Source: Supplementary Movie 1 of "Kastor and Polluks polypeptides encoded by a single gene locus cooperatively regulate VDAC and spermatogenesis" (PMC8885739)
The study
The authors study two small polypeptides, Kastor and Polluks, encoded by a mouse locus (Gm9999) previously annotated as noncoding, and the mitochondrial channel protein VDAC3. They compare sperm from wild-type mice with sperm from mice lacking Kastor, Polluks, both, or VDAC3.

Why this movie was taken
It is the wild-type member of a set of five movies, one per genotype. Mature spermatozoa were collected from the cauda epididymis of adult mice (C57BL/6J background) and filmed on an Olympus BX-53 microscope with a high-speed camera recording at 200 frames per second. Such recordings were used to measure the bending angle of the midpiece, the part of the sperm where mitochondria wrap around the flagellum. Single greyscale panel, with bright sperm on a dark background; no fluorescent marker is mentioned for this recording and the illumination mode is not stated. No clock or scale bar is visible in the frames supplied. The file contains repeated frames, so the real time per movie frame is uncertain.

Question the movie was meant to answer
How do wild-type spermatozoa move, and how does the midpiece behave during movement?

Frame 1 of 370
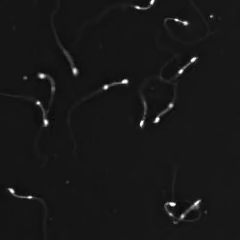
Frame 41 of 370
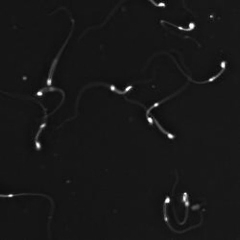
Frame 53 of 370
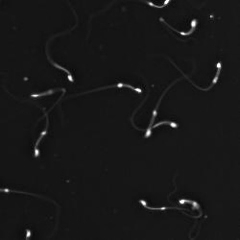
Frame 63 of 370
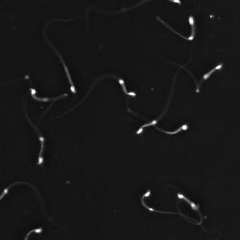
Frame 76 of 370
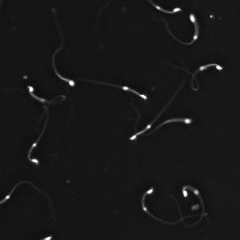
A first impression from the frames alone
The central cell turns away from its strong midpiece hook, whereas other cells turn toward theirs; the tail arch may set the steering. Seen: before about frame 211 the central midpiece hooks mostly to one side while its principal piece is usually arched the opposite way, and the path follows the tail arch. After the apparent roll, the strong hook (264) and the persistent tail arch (251-343) have both swapped sides, and the turn has swapped with them. The far-right and right-hand lower cells instead turn toward the side of their midpiece hook. Inference: mean principal-piece curvature, rather than midpiece bending angle, may predict direction, so midpiece and tail could carry opposite static biases in one flagellum. This matters because the study's readout is the midpiece angle. The tail shape could partly be a consequence of the curved path.

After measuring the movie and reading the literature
One sperm's tail arch and turn flip together
In one of nine wild-type mouse sperm traced, the lasting curve behind the midpiece and the turning direction swapped sides together, but the tail curve tended to follow the turn, and across cells the swimming path was predicted no better by the tail than by the midpiece.

The idea was that a sperm's tail arch, not its midpiece hook, sets which way it turns, with the two carrying opposite standing bends. The decisive tests went against it as a general rule.

First, the path of the head alone, which shares no trace with the tail, was matched by the tail in 9 of 15 two-beat legs and by the midpiece in 10 of 15. Second, tail bend goes best with the turn when measured half a beat afterwards (r=0.92 after, 0.81 together, 0.47 one beat before in the central cell), so the arch may trail the turn rather than steer it. Third, where midpiece and tail disagree, the tail is right in 13 of 17 wild-type windows, but six are the central cell and the rest give 7 of 11; in mutants 14 of 19, with 7 of 12 left after removing one double-knockout cell.

What is seen in the central cell, one of nine wild-type cells traced, remains. After removing duplicate frames, the stretch just behind the midpiece keeps one sign of bend for seven beats and then the other for five; the flagellum's axis turns with it in 12 of 12 windows, and the head's path changes from a right-hand to a left-hand curve. Allowing for beats not being independent, this is suggestive only (p=0.072).

The midpiece description fails. Before frame 211 its average was -1 degree, half the frames on each side, and its strong hooks did not swap. The two comparison cells bend hook and tail the same way, so they cannot separate the predictors. The whole tail even averaged the other way in frames 61-118.

One double-knockout cell does show opposite biases: tail +93, midpiece -34, turning 156 degrees toward the tail's side, tail right in 7 of 7 windows and midpiece in none.

The likely account is a rolled asymmetric flagellum. The roll is inferred from a straight-looking midpiece around frames 209-224; no head marker is resolved. Roll-linked reversal is published for mouse sperm, and opposite mean bends of midpiece and principal piece are published for tethered mouse sperm; human data show average curvature predicting rotation poorly.

The source paper plots unsigned midpiece angle and swimming speeds and, in the passages searched, no turning direction. Nothing here contradicts it. What is left as new, a segment-by-segment comparison in free swimmers, is unsupported beyond two example cells.

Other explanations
1. Proximal tail bend sets the turn, midpiece does not. For: central cell 12/12 vs 6/12; dKO cell N 7/7 vs 0/7; mutant traces 8/8 vs 4/8. Against: head-only path 9/15 vs 10/15; without the two example cells 7/11 and 7/12; tail bend is better correlated after the turn than before. About 0.1.

2. Shared-trace geometry: annulus axis and neighbouring curvature come from one curve. For: whole-tail r is 0.13 with the annulus axis and 0.84 with the chord axis; the cross-cell advantage vanishes with the head-only path. Against: the head path of the central cell still reverses. Likely inflates all tail correlations; about 0.25 as the main cause.

3. Temporal asymmetry (second harmonic) sets the turn. For: dominant in human sperm, where average curvature gives R=0.13. Against: not tested here. About 0.2.

4. Midpiece bend sets the turn. For: simulation cited; 10/15 head-only legs. Against: cell N 0/7, central cell 6/12 windows. About 0.1.

5. Wall or neighbour contact. For: crowded field. Against: the central cell keeps progressing through crossings. Not measured; about 0.1.

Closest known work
Nearest: PMC4354980 (Babcock 2014, opened by passages). Same: free-swimming mouse sperm, reversal of circling on rolling, asymmetry linked to path; it cites bull sperm work relating path curvature to averaged flagellar curvature. Different: the passages read do not compare midpiece with principal piece.

PMC8159377 (Nandagiri 2021, opened by passages). Same: mean shape is concave opposite ways in midpiece and principal piece. Different: tethered sperm, no path.

PMC5680276 (human sperm, opened by passages): average curvature is a weak predictor of rotation; contrary to the idea.

PMC8387022 and PMC8249298: abstracts only, same general principle of rolling and asymmetric beats.

Left as new: only the segment-by-segment comparison in free swimmers, and the present data do not support it beyond two example cells.

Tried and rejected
The first tracker gave no output, probably a time-out; rewritten. Traces that jumped to other cells were restricted or reseeded. Tight hooks make the trace coil, so midpiece values above about 150 deg are unreliable. One-beat path direction was too noisy. Midpiece range and maximum did not clearly predict signed turn. Annulus brightness gave no clean roll signal. Dropped after the check: the claim that the tail predicts turning across cells, because the head-only path, lag and sign-conflict tests did not support it. Not possible here: head-hook orientation to prove the roll, and a causal test.

